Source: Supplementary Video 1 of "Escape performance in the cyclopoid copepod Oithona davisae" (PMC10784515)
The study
The authors film adult Oithona davisae (males, females without eggs, and ovigerous females, which carry an egg sac) from Sevastopol Bay, Black Sea, in small 2 mL cuvettes. They trigger escape with a short (5 ms) electrical pulse and measure how temperature, acclimation, sex and egg-carrying relate to the movement.

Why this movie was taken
It shows one escape reaction of a single ovigerous female. Ovigerous females were collected in summer and recorded at 22 °C. Filmed at 1,200 fps (about 0.83 ms per recorded frame) with a long-focus lens and collimated white LED back light; the file appears to repeat each image about four times. The copepod is pale on a dark background. No stain is used; green and red marks are drawn on the animal. The paper does not explain them; they probably mark the prosome (front body) centre and the egg sac, respectively, but this is unsure. No clock or scale bar; typical female body length is 0.518 mm.

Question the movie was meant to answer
How do the body, the appendages and the egg sac of an ovigerous female move during an escape reaction?

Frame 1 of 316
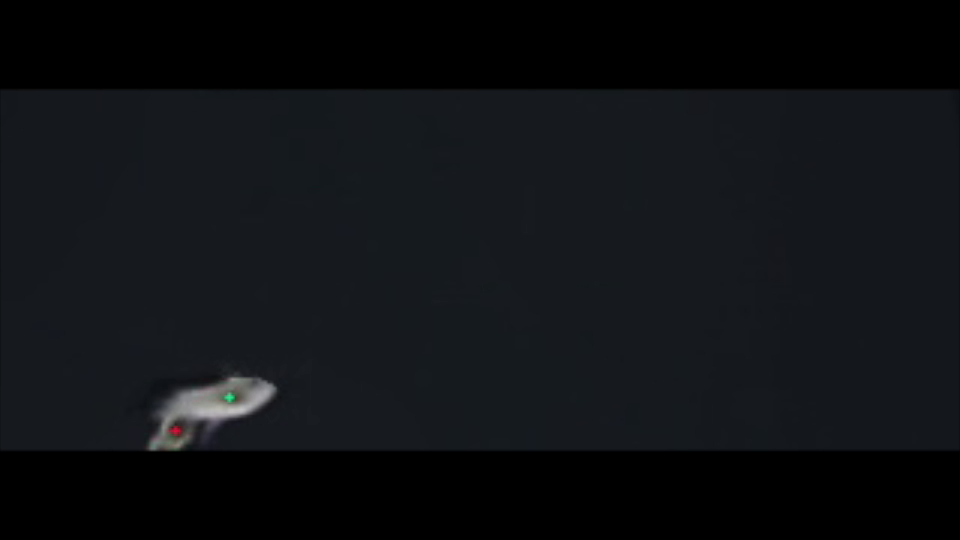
The system is an ovigerous *Oithona davisae* female, about half a millimetre long. Her rigid prosome houses the muscles that drive the swimming legs, a slender, flexible urosome trails behind it, and the brood is attached near the front of the urosome. *Oithona* females typically carry paired egg sacs, but only one rounded outline shows here. *Oithona* is known as an ambush feeder: it mostly hangs still or sinks slowly, sensing water disturbances with setae on its antennules. A threat normally triggers a jump, in which the antennules fold back and the paired swimming legs beat rearward in sequence, from back to front, then recover together; in copepods only the power stroke is staggered, the recovery being synchronized [PMC3480368]. Here a 5 ms electrical pulse replaces the predator's signal, probably exciting nerve or muscle fairly directly. The test is how this motor works while carrying a brood, which adds mass and drag at the rear and is joined only by a narrow attachment.

Her tapered head end points toward the open water, and the brood (probably the part with the second mark) hangs at a steep angle below the rear of the prosome, partly cut off by the field edge. Body and brood are therefore not aligned in a streamlined posture. Only faint fine processes show near the head and underside, so the positions of antennules and legs are unresolved. A single frame cannot tell whether she is resting or has already begun to respond.

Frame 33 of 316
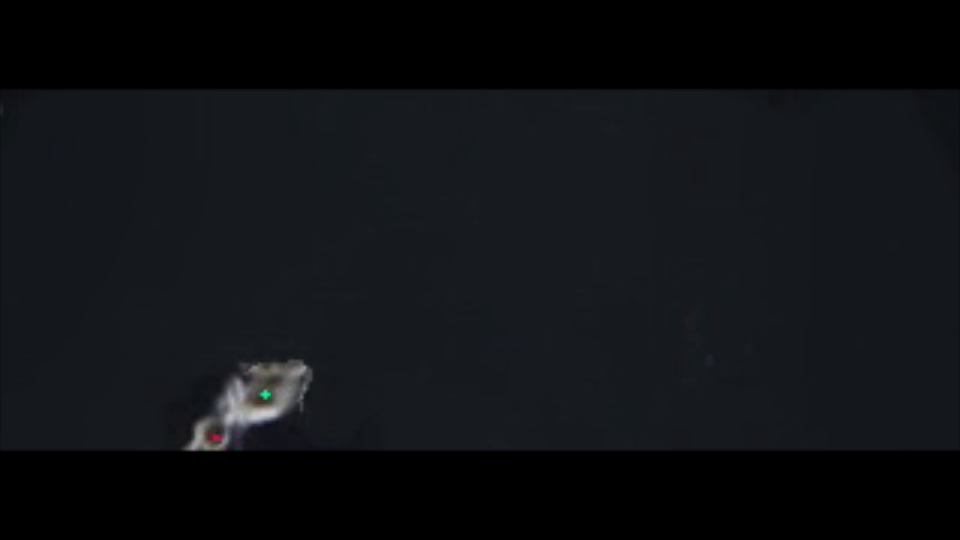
The female ends a brief thrust, folds, resets her legs and begins another stroke, all within about 7 ms. A process standing out from the prosome sweeps rearward and is folded by about 2.5 ms while the prosome advances. This fits the last swimming-leg pair of a stroke already under way, although an antennule folding back cannot be excluded.

The prosome then almost stops and rotates steeply head-up, while the brood and urosome keep coming forward and close in on it, sharply bending the joint between them. Drag on the trailing brood, active flexion and the rear body's momentum could all contribute. Only after the pitch has begun does a thick bundle lift off the rear body and swing forward against the prosome, as expected of leg pairs recovering together. A short process on the opposite rear side stays in place throughout; it does not beat with the legs, so it may be the tip of a folded antennule.

By the end the prosome has swung partway back down, the joint has reopened and processes peel away from the prosome's rear, so the next power stroke is starting. Rotation out of the image plane probably explains some of the prosome's rounding. The brood briefly carries two marks, as overlapping paired sacs would.

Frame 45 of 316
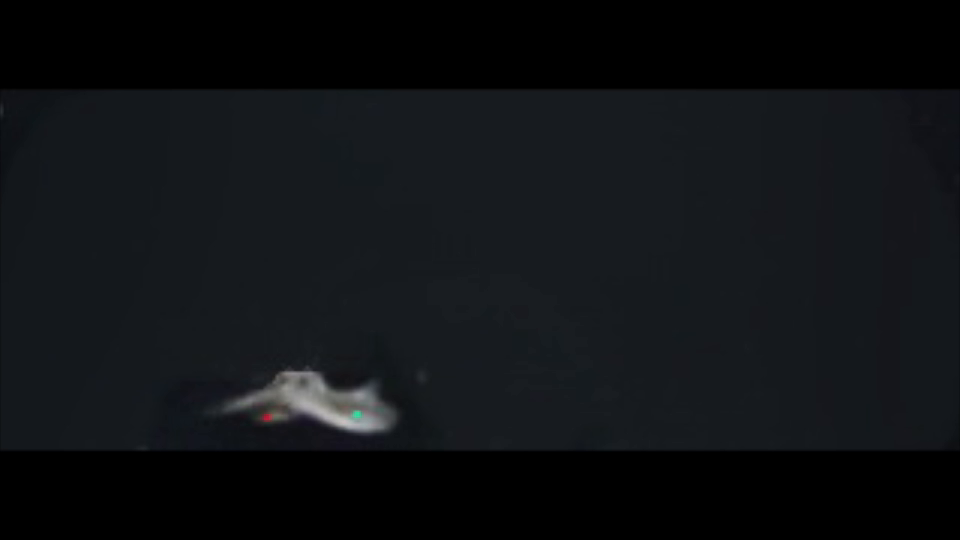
The female is into a renewed thrust: over about 2.5 ms the prosome accelerates forward by roughly half a body length, averaging about 110 mm/s and reaching about 140 mm/s at the end if she is of typical size. The likely motor is another swimming-leg stroke. A cluster of processes tipped with fine setae first stands out from the prosome, then lies near its junction with the urosome. It stays almost fixed in the water, or slips slightly back, while the prosome drives forward, as expected of paddles working against water by drag. Another process still projects near the head, perhaps a leg pair yet to sweep or an antennule.

As she advances, the prosome swings from head-up through level to head-down. Thrust from legs on the upper side would produce this torque, so that side is probably ventral. The egg sac barely moves at first, then is pulled along and lifted beside the now-trailing urosome. This lag fits the brood being towed passively through its narrow attachment. The body is more extended but arched, not fully streamlined.

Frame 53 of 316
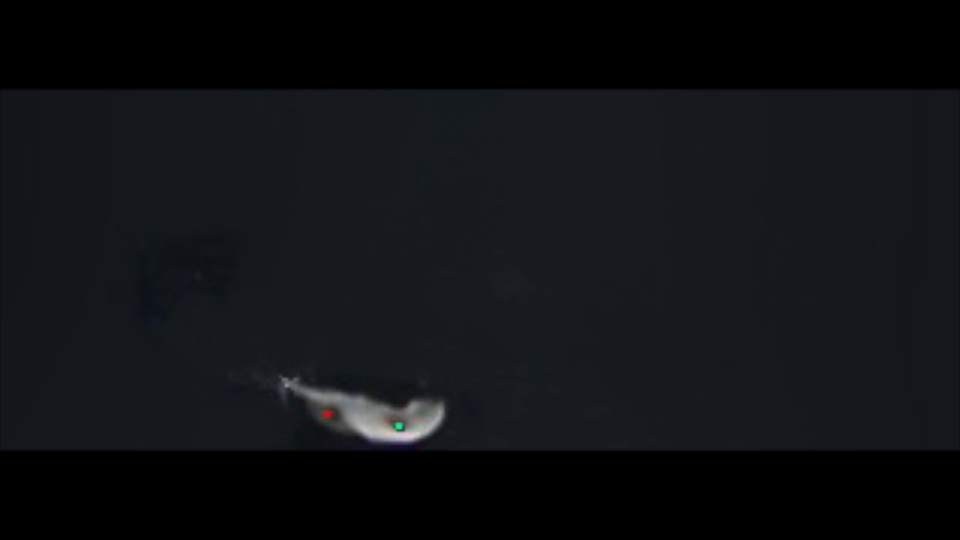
The female completes the power stroke and her forward drive fades. The process still standing out near the head sweeps rearward past the prosome, then disappears against the body, all within about 1.7 ms. Its tip slips slightly back through the water as the prosome advances, favouring a front leg pair sweeping last in the back-to-front sequence; a folding antennule remains possible.

The prosome holds roughly 120–125 mm/s for the first half, if she is of typical size, then slows clearly, to somewhere between a quarter and two-thirds of that; the tipping body makes the lower figure uncertain. At this small size, viscous drag brakes the body quickly once the paddles stop pushing. The egg sac slows less and closes on the prosome, as in the earlier stall, so the towed brood again lags behind changes in prosome speed.

The body's curve reverses: the head end tips up and the rear line, ending in splayed setae, now slopes upward. That tip is probably the urosome with its caudal setae, swung toward the leg side, although folded leg setae may contribute.

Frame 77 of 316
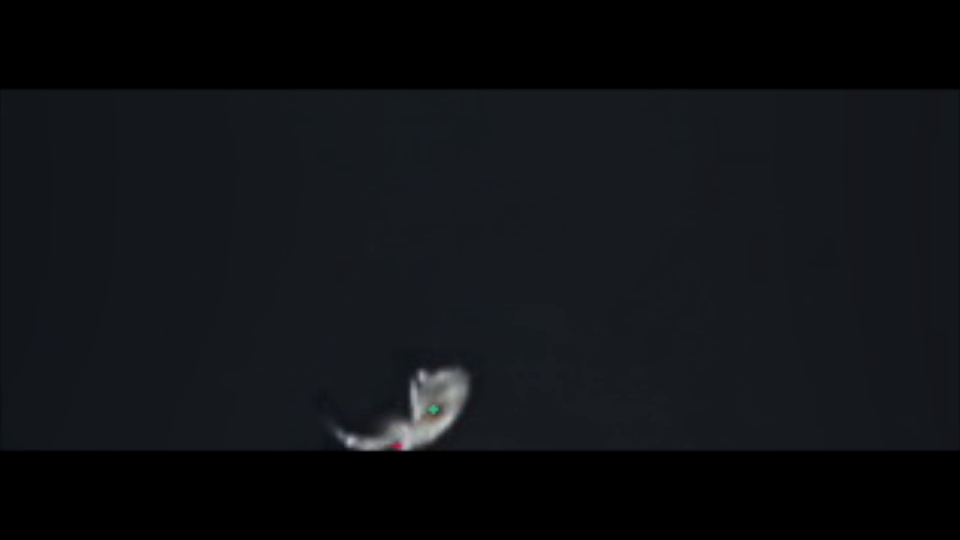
The female folds, resets her swimming legs and begins another power stroke, all within about 5 ms. The head end tips up and the urosome swings toward the leg side while the legs still lie along the rear body. A thick bundle then lifts away and swings forward until it lies against the prosome, leaving the thin urosome exposed behind. This fits the leg pairs recovering together, and it supports the concave side being ventral.

The prosome almost stops for about 3 ms while she jackknifes further. Because the bending starts before the legs leave the rear body, active ventral flexion or the rear body's momentum probably begins the fold. Legs swept forward push water the wrong way, so their reaction could then deepen it and, with drag, hold her in the stall.

A short process then swings out from the rear of the prosome, as expected if the hindmost pair fires first. The prosome advances again and the urosome swings back as the joint reopens. The brood's mark kept advancing during the stall, consistent with passive lag, but the sac is partly outside the field.

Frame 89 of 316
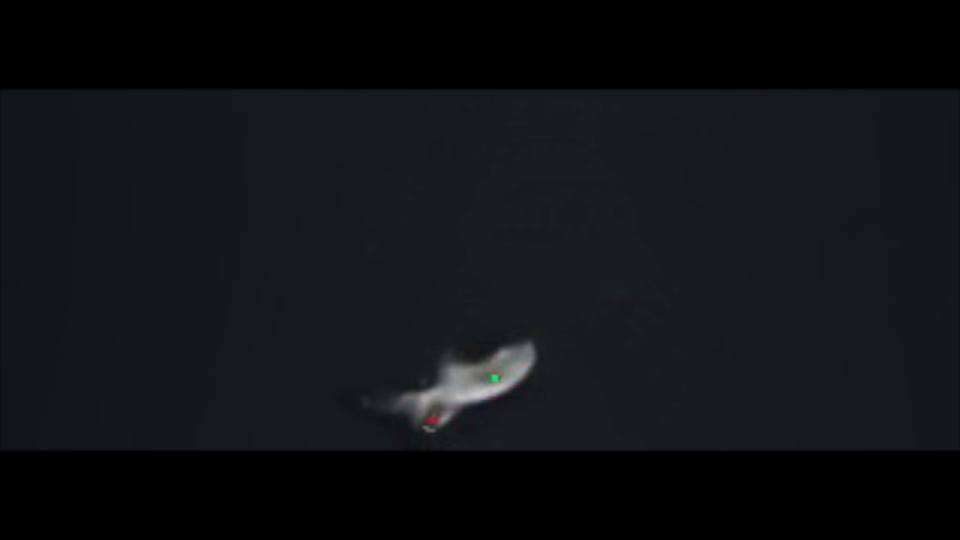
The female drives herself forward by unfolding from the jackknife, and thrust seems to arrive in two pulses as successive leg pairs fire. Legs held against the prosome sweep back first to its junction with the urosome. Another process with a blurred fringe then stands out farther forward and sweeps rearward as the body lengthens. This fits the back-to-front sequence, although a very fast reset of the same legs cannot be excluded.

Over about 2.5 ms the prosome averages roughly 80 mm/s, if she is of typical size. It slows to about half its initial speed between the sweeps, then exceeds 100 mm/s, suggesting incomplete overlap between strokes, with drag braking her in the gap. Off-axis thrust on the ventral side, probably with active extension, swings the head down toward level while the urosome swings back to trail.

The egg sac, now in view opposite the legs, barely moves at first, then follows. Its gap to the prosome widens, narrows slightly during the dip and widens again, as expected of a passive towed load.

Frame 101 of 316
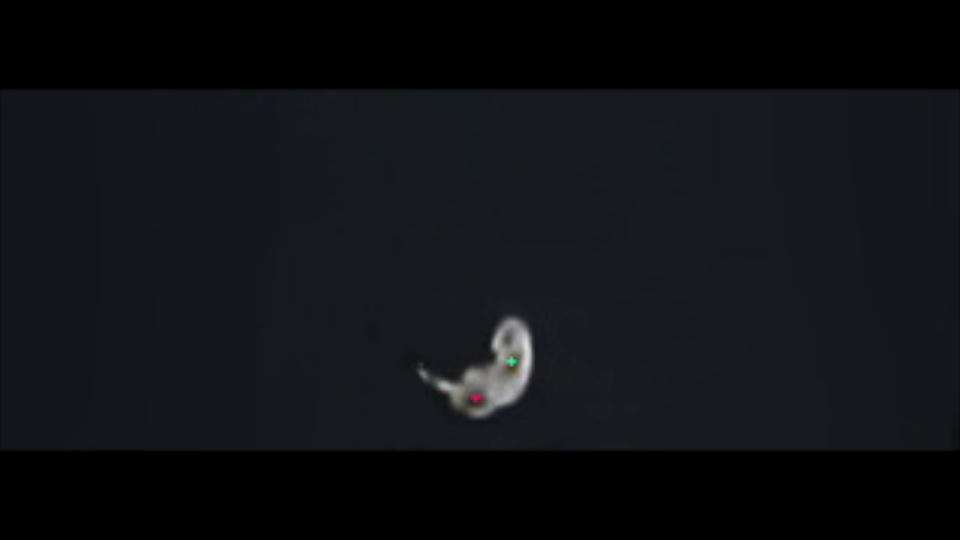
The female ends this power stroke and begins to fold ventrally again, losing most of her drive within about 2.5 ms. The fringed legs sweep back against the rear body, leaving a thin urosome with its tip setae behind. With the paddles folded, drag brakes the prosome from very roughly 60 to 20 mm/s, assuming typical size.

The prosome pitches from a shallow climb to almost upright while the urosome swings up toward the leg side. Only at the end does a rounded lobe, probably the leg bundle, bulge from the ventral rear, suggesting that recovery is starting. Because most of the bending again comes first, leg reaction cannot be what starts it; active flexion or the rear body's continuing momentum is more likely.

The egg sac slows less than the prosome, and their marks draw about one-third closer. The brood thus again keeps coming as the prosome stalls, perhaps adding to the fold through its attachment near the bending joint.

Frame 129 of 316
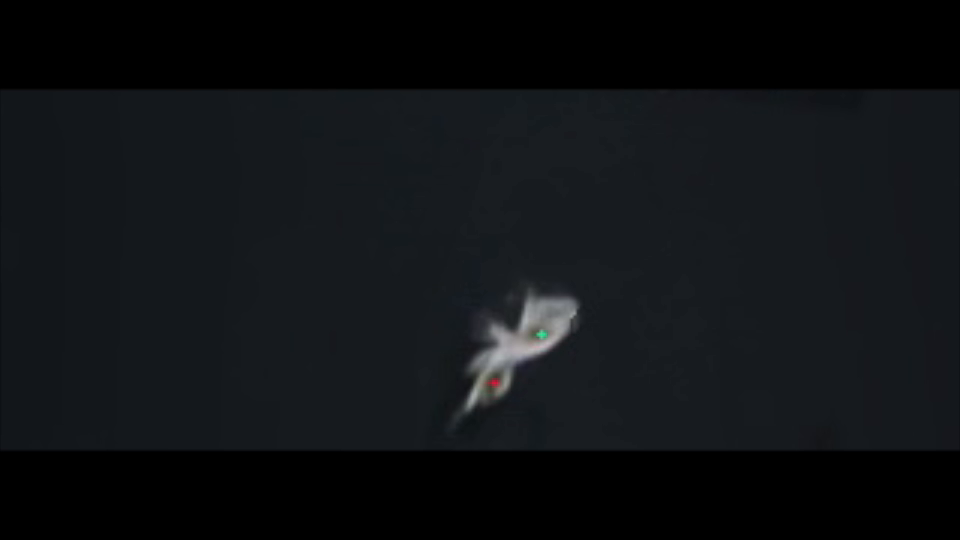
The female completes another leg reset and launches the next power stroke, in about 6 ms. The leg bundle lifts off the rear body and swings forward as one unit until it lies flush against the ventral prosome. During this reset the prosome makes essentially no headway and stays near upright and folded, as expected if the legs' rearward reaction and drag cancel her remaining momentum.

A small process then leaves the rear of the prosome, and soon three fringed processes fan out at different stages, the hindmost farthest back. This is the clearest support so far for back-to-front firing, here with overlapping strokes. The prosome picks up to roughly 45–65 mm/s, assuming typical size, and tips toward level as the urosome swings behind. The sac hardly moves until the body straightens, then follows.

This stroke starts about 9 ms after the last, and beating has outlasted a 5 ms pulse, so her nervous system probably generates the rhythm after the initial trigger.

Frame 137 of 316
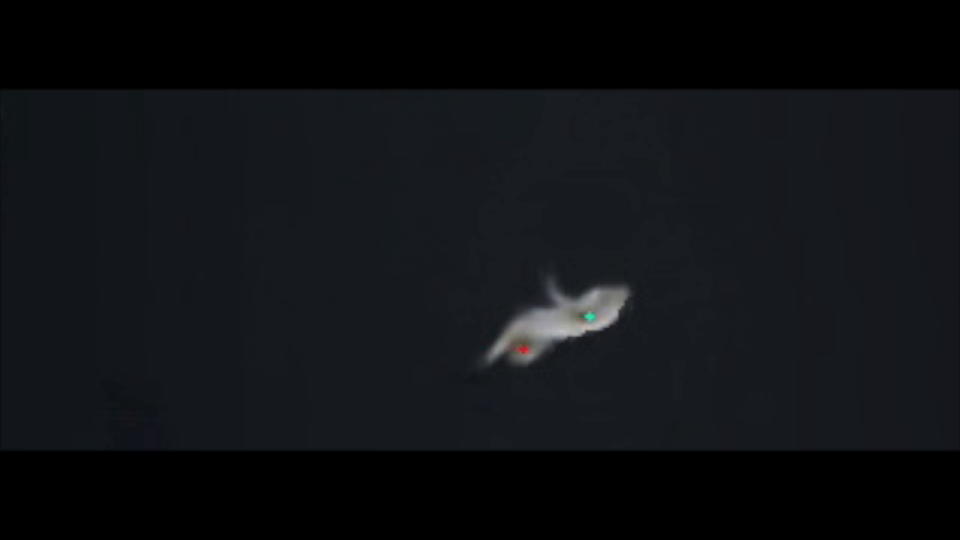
The female carries this power stroke through its later leg pairs, and overlapping beats keep her accelerating. Over about 1.7 ms the prosome goes from roughly 80 to 90–100 mm/s, assuming typical size, without the mid-stroke dip seen earlier. The hindmost legs fold against the rear body, which thickens over the base of the urosome. Of the fringed processes that stood out farther forward, only one remains free, its tip bent rearward and slipping slightly back as the body advances. The simplest reading is that each pair folds as the next sweeps out. At least three can be told apart in this stroke, against *Oithona*'s four well-developed swimming-leg pairs, so two pairs may overlap in the view. At 0.83 ms per image, individual legs cannot be followed with certainty.

The body opens and levels as the urosome rises behind the prosome, probably through leg torque, active extension or both. The egg sac now moves almost as fast as the prosome but more steeply upward, drawing closer in line behind it. Its gap widens only slightly, so its initial lag has largely ended and the attachment is probably transmitting the pull.

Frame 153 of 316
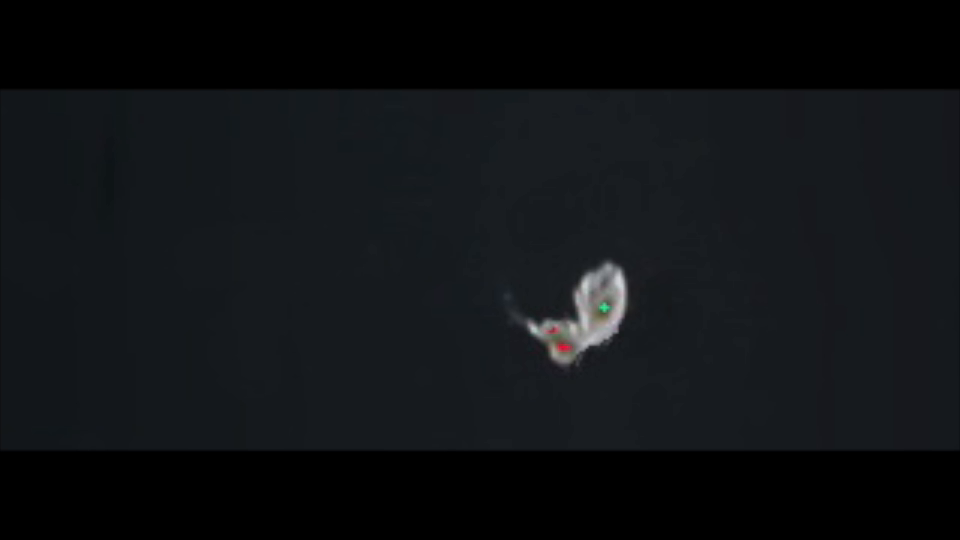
The female finishes this power stroke and resets her legs for another, all within about 3.3 ms. The last free leg process collapses against the rear body, and the prosome drops from roughly 100 mm/s to 30 or less within about 1.7 ms, assuming typical size, as drag takes over. The folded legs then peel off as one bundle and swing forward to lie along the ventral prosome within about 2 ms. Headway essentially stops during this swing, as expected if forward-moving paddles add braking.

The prosome is already pitching up and the urosome rising before the bundle clears the rear body. This again means leg reaction cannot start the fold alone, though it may deepen it.

The brood at first keeps moving faster than the slowing prosome, closing their gap by about a fifth before both stop. Two rounded lobes, each with a mark, now separate at the rear with the thin urosome extending beyond them. This is what paired sacs would look like as the rear body turns, although the second lobe could instead be the base of the urosome.

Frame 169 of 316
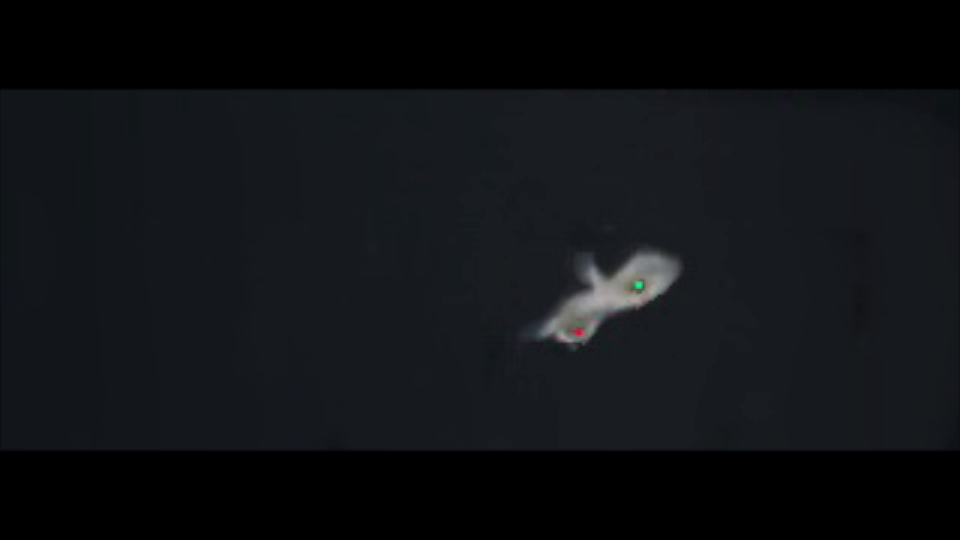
The female starts another back-to-front power stroke and drives herself out of the jackknife, accelerating throughout these 3.3 ms. A slim process peels off the ventral side of the rear prosome, probably the hindmost leg pair. It swings out with its fringe spread and sweeps back over the urosome, while a second fringed process farther forward stands out and begins its own sweep. Prosome speed climbs from roughly 10 to 90 mm/s, assuming typical size, fastest once several legs have engaged, so successive strokes again seem to add thrust before drag can brake her.

The prosome tips from near-upright toward level as the urosome swings behind it. Early on, the brood shifts slightly rearward while the prosome advances, so the opening joint probably swings it back before towing begins. It then follows at about 50–60 mm/s, and the gap has widened by about a third.

The two rear lobes merge into one profile, which fits paired sacs overlapping as the rear body turns, but does not exclude the urosome.

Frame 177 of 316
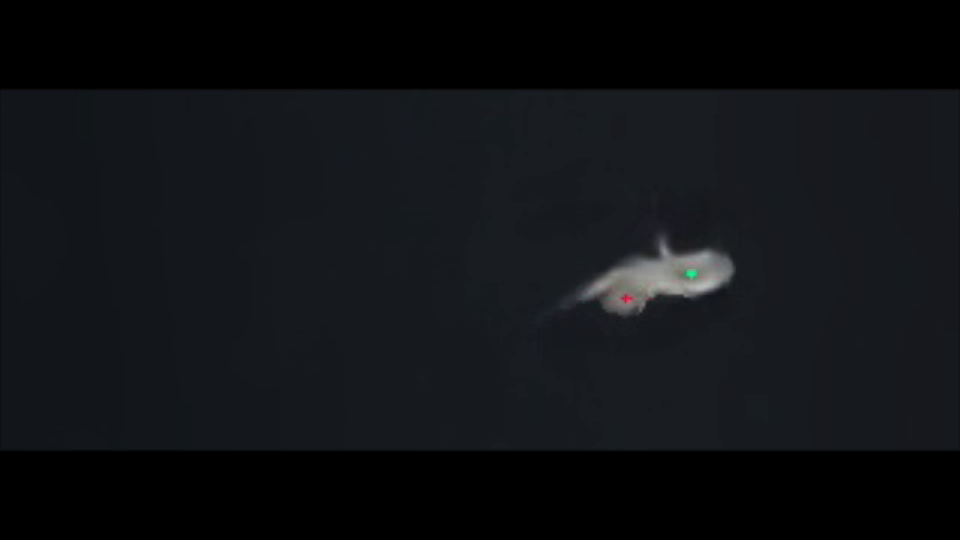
The female passes the power stroke forward along her leg pairs and reaches about her fastest drive again, close to the peak of her second stroke. The fringed process at the rear of the prosome folds away while another stands out farther forward, with a short pointed one emerging ahead of it. Within 0.83 ms the second also folds, and the foremost remains, its tip slipping slightly back in the water as the body passes. This replacement fits separate pairs firing back to front, though one image per step cannot prove each leg's identity.

The prosome first slows to roughly 60 mm/s, then surges to about 130 mm/s by its mark, assuming typical size; motion blur makes the peak uncertain. The smooth build-up in my last note therefore did not continue: drag probably braked her between strokes before the front pairs engaged.

She tips nearly level and straightens, the urosome and its setae trailing behind. The brood now slightly outpaces the prosome, swinging up and narrowing their gap by about a tenth, so its initial lag is over. It shows as one rounded lobe distinct from the urosome, leaving the paired-sac question open.

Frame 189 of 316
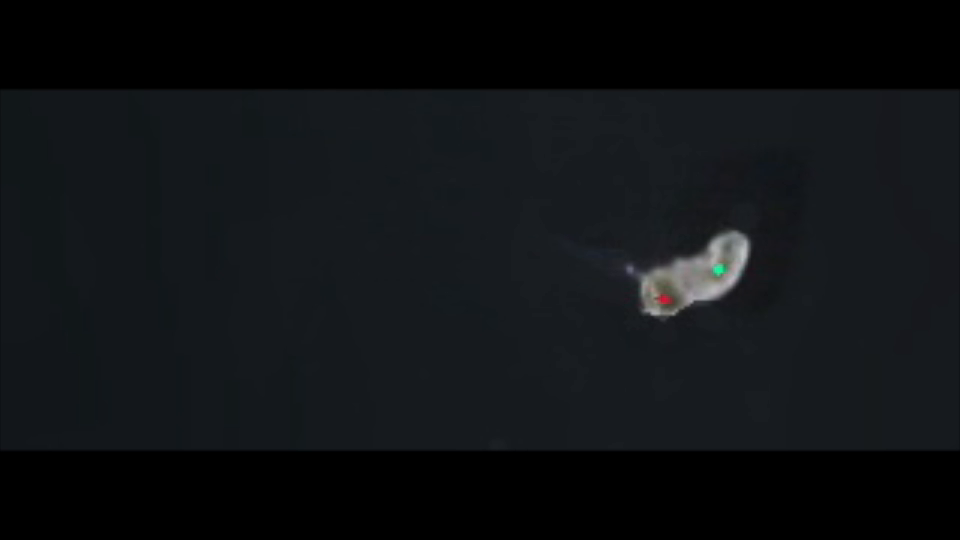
The female ends this power stroke and begins the ventral fold again, losing nearly all her drive within about 2.5 ms. The last leg process that stood out, probably the foremost pair, collapses against the body in the first 0.83 ms. The prosome then slows from roughly 70 to 20 and finally about 10 mm/s, assuming typical size, as expected when drag acts on a tiny body with no paddles pushing.

The prosome pitches from nearly level to steeply head-up, while the urosome's setae swing from trailing below the body axis to pointing up toward the leg side. No leg bundle has yet clearly lifted free, so this cycle too indicates that the fold begins before leg recovery. Active flexion, rear-body momentum or both could start it.

The egg sac first slows alongside the prosome, then keeps moving at roughly 40 mm/s as the prosome almost stops, closing their gap by about a tenth. Momentum and the bending joint probably both carry it forward.

